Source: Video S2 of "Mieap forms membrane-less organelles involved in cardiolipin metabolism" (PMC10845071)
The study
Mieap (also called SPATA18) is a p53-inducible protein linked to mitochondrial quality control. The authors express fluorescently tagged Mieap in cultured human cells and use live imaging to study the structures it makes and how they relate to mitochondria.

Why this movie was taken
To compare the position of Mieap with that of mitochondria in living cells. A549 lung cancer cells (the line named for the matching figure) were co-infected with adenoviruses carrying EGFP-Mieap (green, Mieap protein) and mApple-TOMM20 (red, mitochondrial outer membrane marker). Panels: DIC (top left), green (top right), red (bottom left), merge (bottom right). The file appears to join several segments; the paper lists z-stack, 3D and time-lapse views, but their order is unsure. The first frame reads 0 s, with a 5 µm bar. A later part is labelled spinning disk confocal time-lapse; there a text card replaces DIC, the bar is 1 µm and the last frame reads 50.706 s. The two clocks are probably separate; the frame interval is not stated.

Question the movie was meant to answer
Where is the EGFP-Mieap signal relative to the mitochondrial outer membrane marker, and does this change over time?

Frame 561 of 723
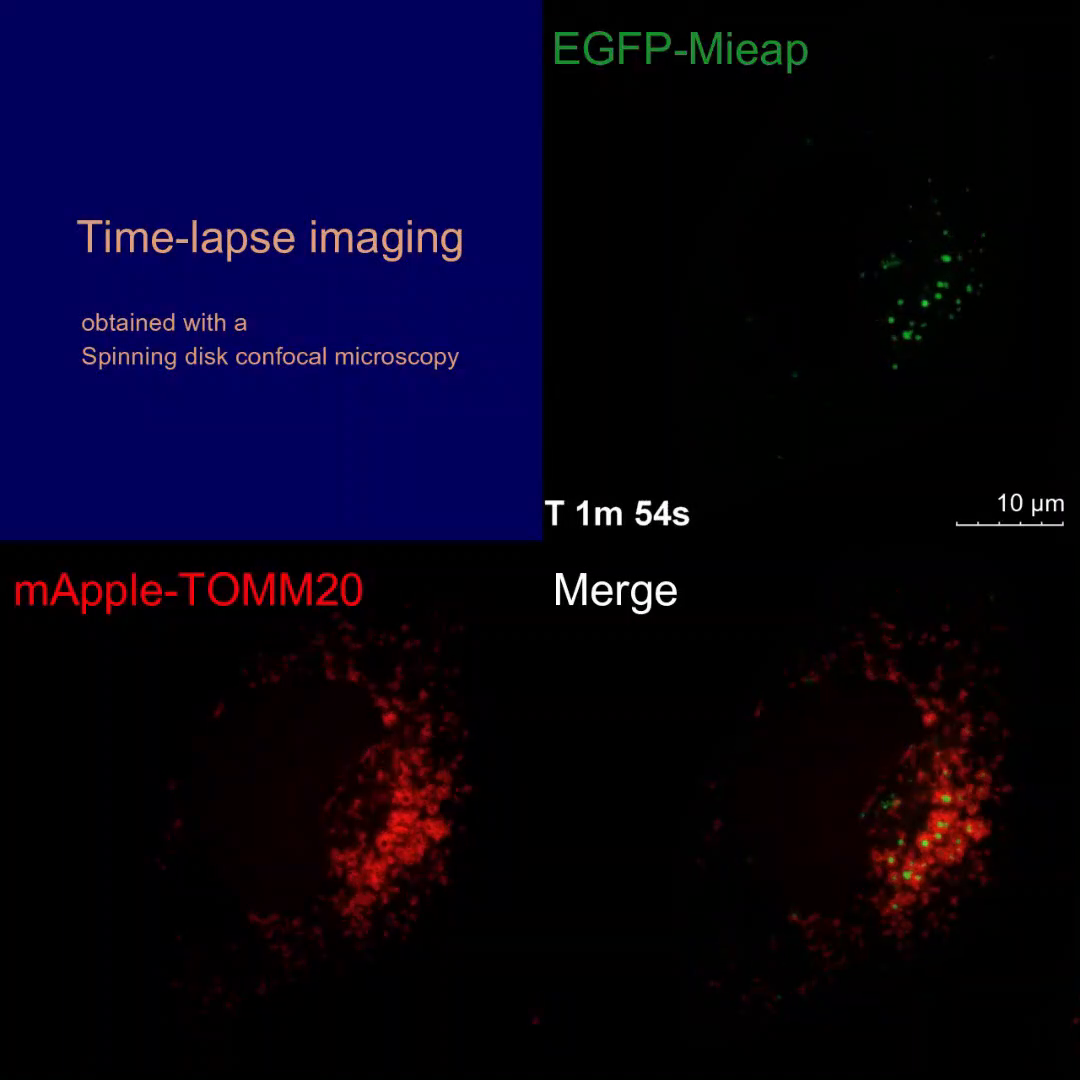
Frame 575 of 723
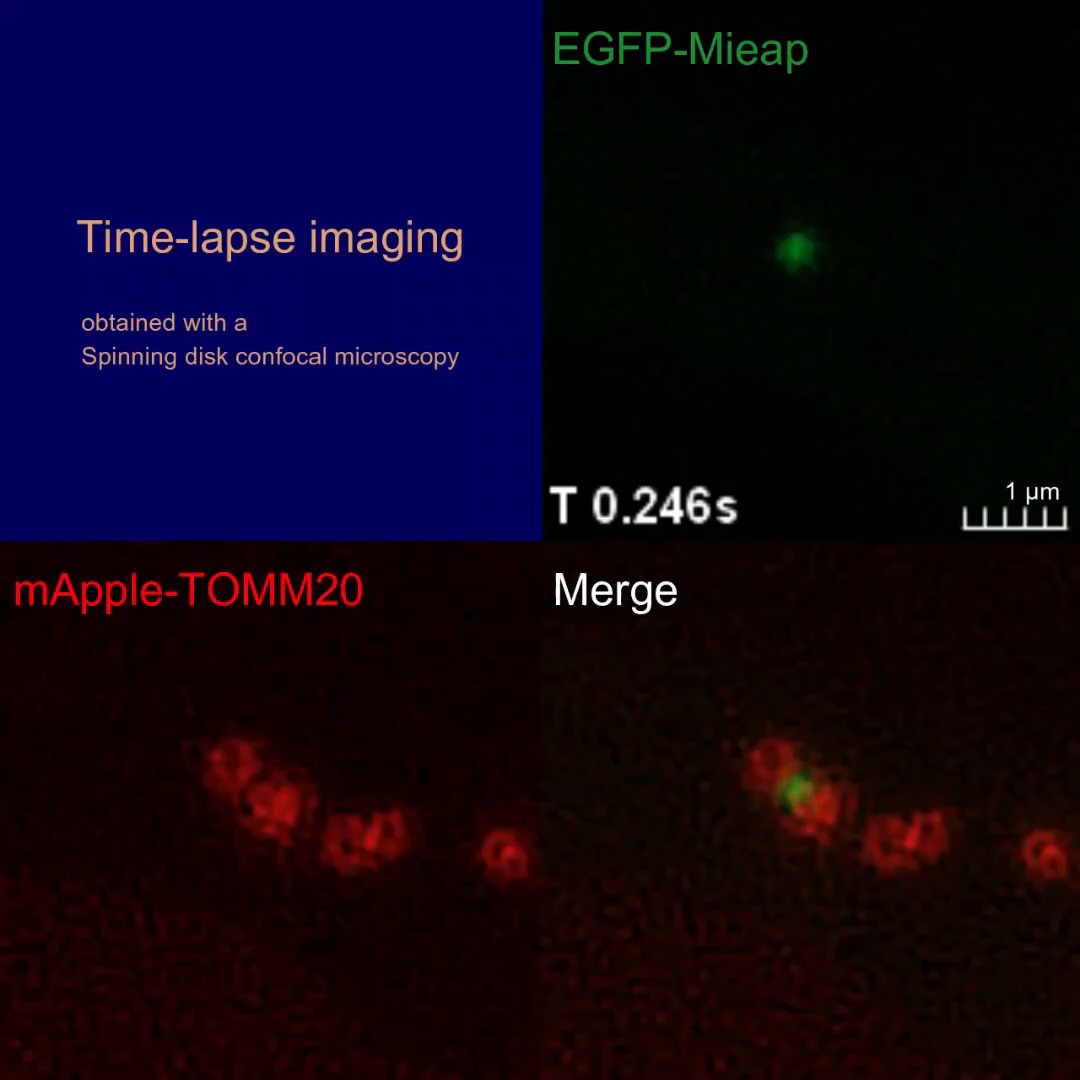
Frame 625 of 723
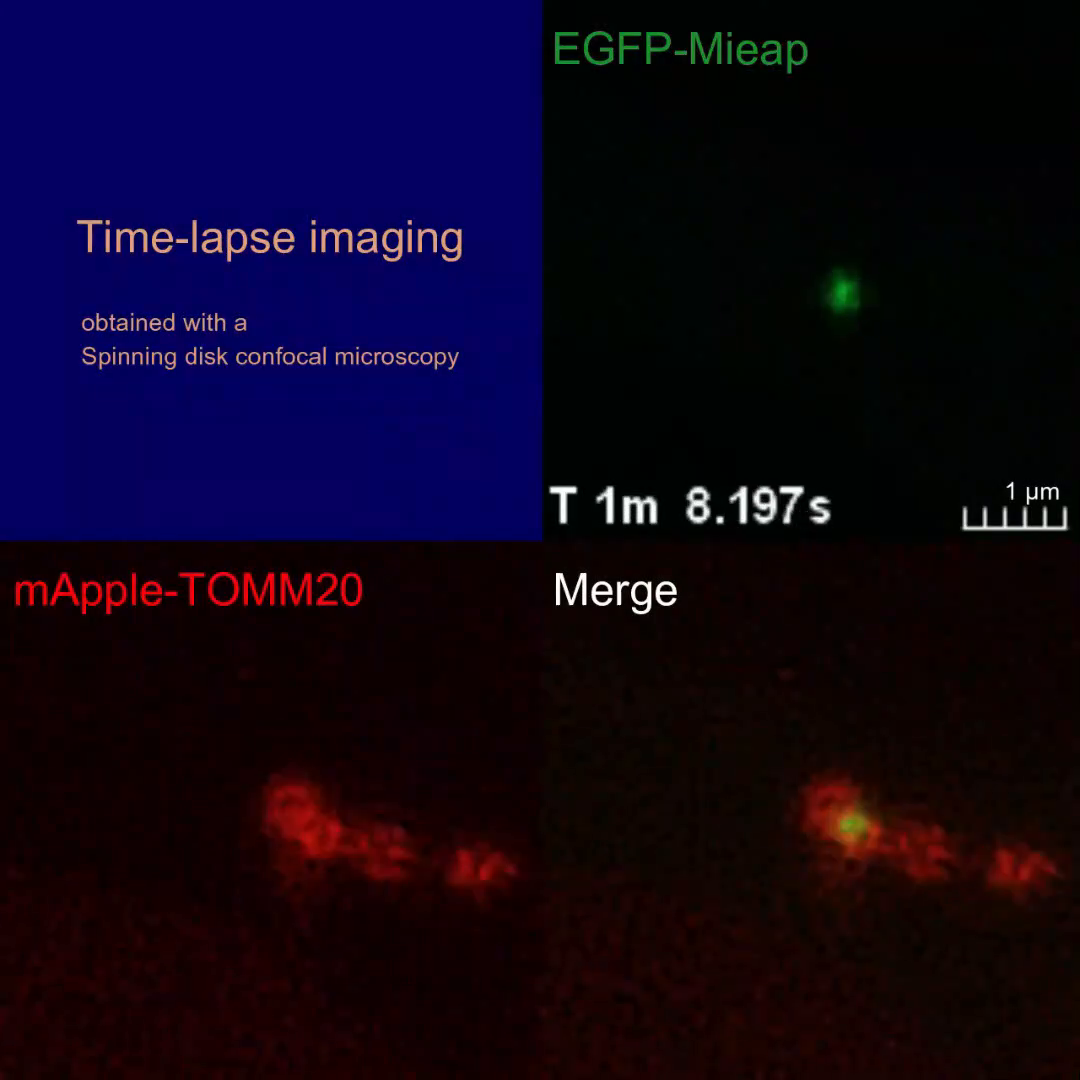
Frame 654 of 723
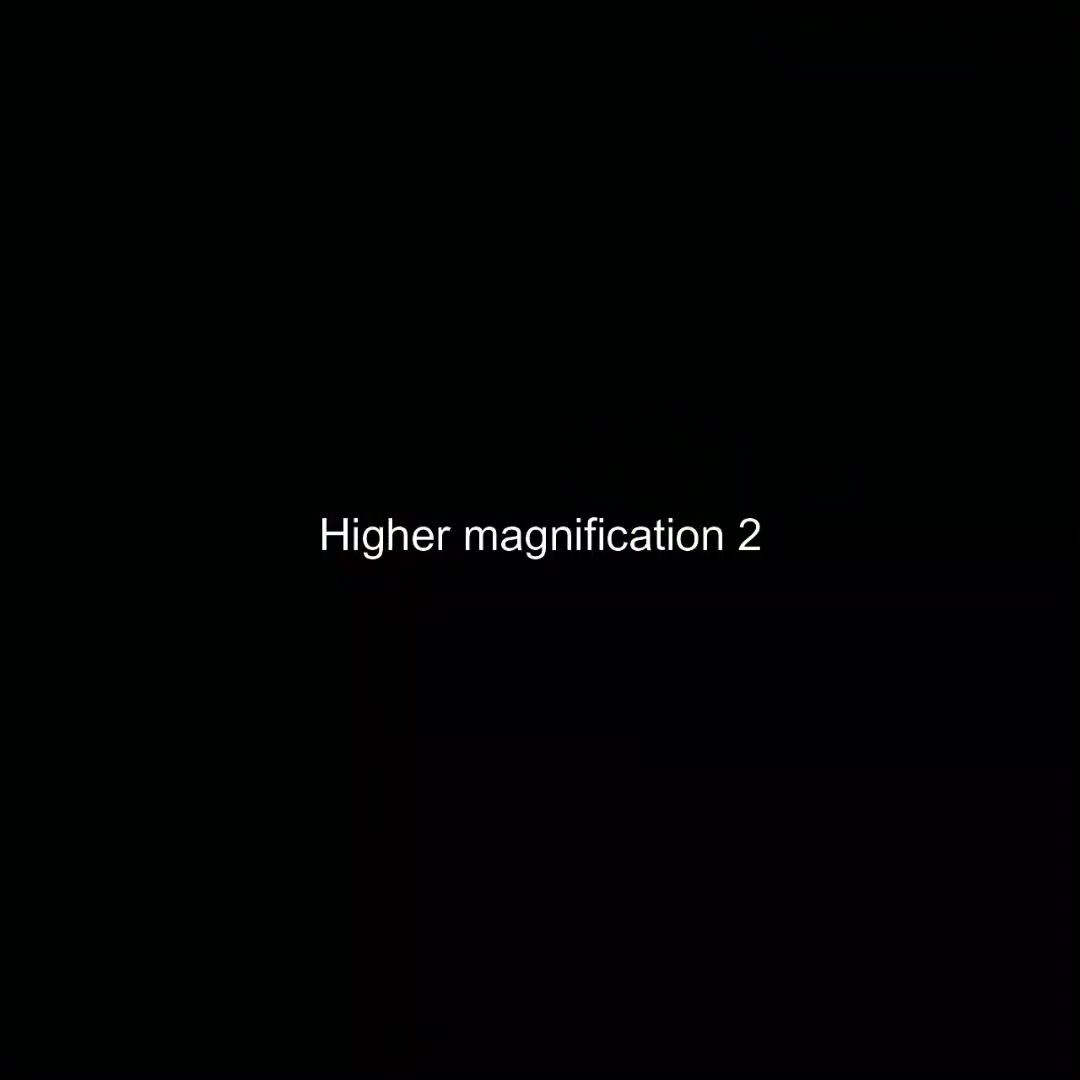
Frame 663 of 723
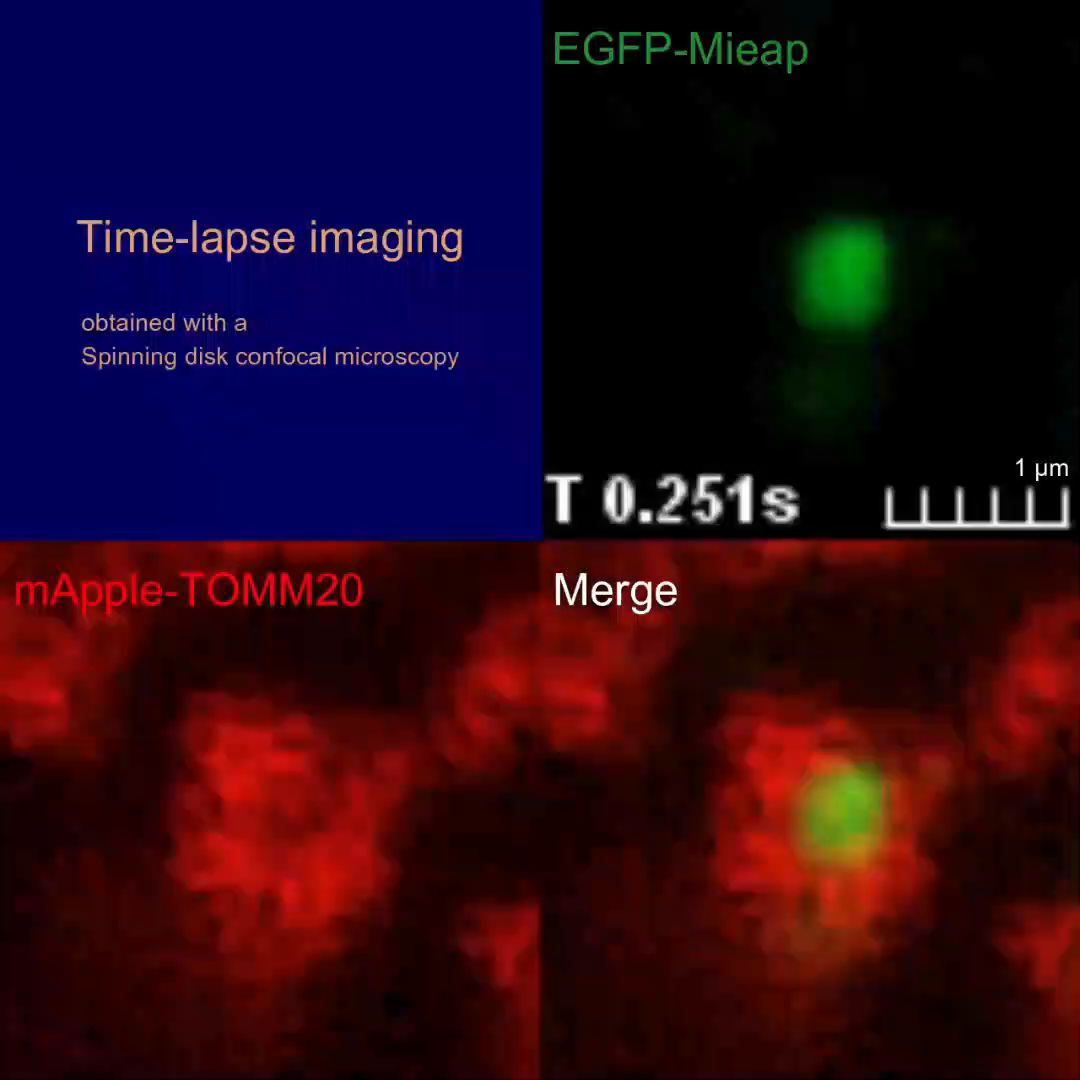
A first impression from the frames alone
Mieap body passes from the join between two mitochondrial profiles to the middle of one TOMM20-bounded mass. Seen: at 0.246 s the body sits at the join of two rounded profiles. Body and profiles move together and reverse together. By about 34-46 s TOMM20 borders the body on all sides, and at moments it is weaker where Mieap lies. Inference: the body fills a compartment in a mitochondrion that turns into view, or two mitochondria close or fuse around a Mieap body at their contact. The second reading would give Mieap a bridging role that the background does not mention. It was seen once, in one plane.

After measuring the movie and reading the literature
Mieap droplet looks enclosed; no fusion shown
In one droplet, followed for about 50 seconds in one focal plane, a Mieap droplet first seen between two round mitochondrial profiles often looks ringed by them later, but the ring opens again, and stepping through focus changed the look of another droplet in a similar way, so fusion or bridging is not shown.

The question is whether a Mieap body passes from between two mitochondria to inside one, which could mean they close or fuse around it. The tests that would settle it, z data and a matrix or inner-membrane marker for this body, do not exist in the movie. What follows concerns one body in one plane.

The starting picture is real. At 0.246 s the body lies between two rounded TOMM20 profiles. Body and profiles travel about 0.7 um one way and back together. After about 33 s the TOMM20 mass is rounder and somewhat brighter, and TOMM20 at the body is weaker relative to its surround: 0.89 against 1.16 before 25 s. The late hollow is probably real, since random points in the same mass do not show it.

The passage itself is not supported. Ring coverage does not differ between early and late frames (p=0.72). The ring is incomplete in 3 of 9 frames before 12 s, 0 of 9 from 12 to 25 s and 5 of 14 after 33 s. This is a fluctuating ring, not a completed enclosure.

Can a changing view explain it? In one z-stack, stepping through focus turns a body beside a profile into a ringed one and then opens the ring, with a similar change in the central dip. In a second z-stack the ring stayed complete in 5 of 5 planes, so the control worked in 1 of 2. In another body that stayed ringed in all 16 time points measured, the central dip still varied from 0.52 to 0.99: the dip alone is no evidence of closure. The nuclear edge barely moves, which argues against a large focus jump. Local tumbling is therefore an inference.

There is also an editing fault. At frame 615 the red and merge panels restart while the green panel and clock run on to 101 s. Frames 587 and 625 share fine red texture, and green and merge positions agree within 2 px in 20 of 20 earlier frames and 0 of 18 later ones. The flagged frames precede it; the seeming second cycle is a replay.

The paper already states that TOMM20 entirely surrounds Mieap bodies and plots the dip. NME3 is a published protein enriched between mitochondria before fusion; nothing measured here puts Mieap in that class. I favour a changing view (0.6) over contact without fusion (0.15) or closure (0.12), and the remainder is undecided. Fast volumes with matrix photoactivation would decide.

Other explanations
1. Two mitochondria close or fuse around the body, about 0.12. For: rounder, brighter mass, lower two-lobe modulation (0.58 at 0.2 s; 0.11-0.33 after 33 s), deeper centre dip. Against: ring reopens at 40.4 and 49.4 s, coverage does not rise. Content mixing untested.
2. The body sits outside two outer membranes at their contact, without fusion, about 0.15. For: lies in a gap in frame 575; ring incomplete in 8 of the 23 frames before 12 s or after 33 s. Against: the paper shows other, mostly larger wild-type bodies enveloped. A gap cannot be told from a narrow waist here.
3. Panel mismatch: rejected before frame 615 (20/20 within 2 px), the cause of panel-to-panel separation after it (18/18). A short delay between colours is not excluded.
4. Super-resolution texture making single-frame rings and dips: contributes, but the late dip lies below random points in the same mass.

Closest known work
Nearest: PMC10845071 (source, opened): same material, states TOMM20 surrounds Mieap bodies and shows the dip. Left over here: one body's 51.6 s record of a fluctuating ring, and the panel replay; neither is a new biological mechanism.
PMC10432850 (opened): NME3 enriched at the interface of two mitochondria before fusion, with Tom20; the kind of tether a bridging reading needs, but another protein.
PMC3022026 (opened): immuno-EM puts Mieap within mitochondria; fixed cells.
PMC3022033 (opened): Mieap-induced vacuoles engulf mitochondria, reverse topology, far larger.

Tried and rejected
One-way enclosure by ring coverage: no early/late difference. Second pass as repeat: a replay. Whole-panel looping: rejected, green and clock continue. Replay in other time-lapse segments 527-561 and 663-723: panels agree, median r 0.94 and 0.98. Z-stack frames 491-517 agree poorly (0.28), unresolved; a check used the green and red panels there. Plane-change control: reproduced in 1 of 2 z-stacks. The first tracking followed label text or the unsynchronised green panel in some frames and was replaced by merge-panel tracking; a first z-stack script failed and was rerun. Searches for Mieap bridging or condensates joining mitochondria found nothing closer.

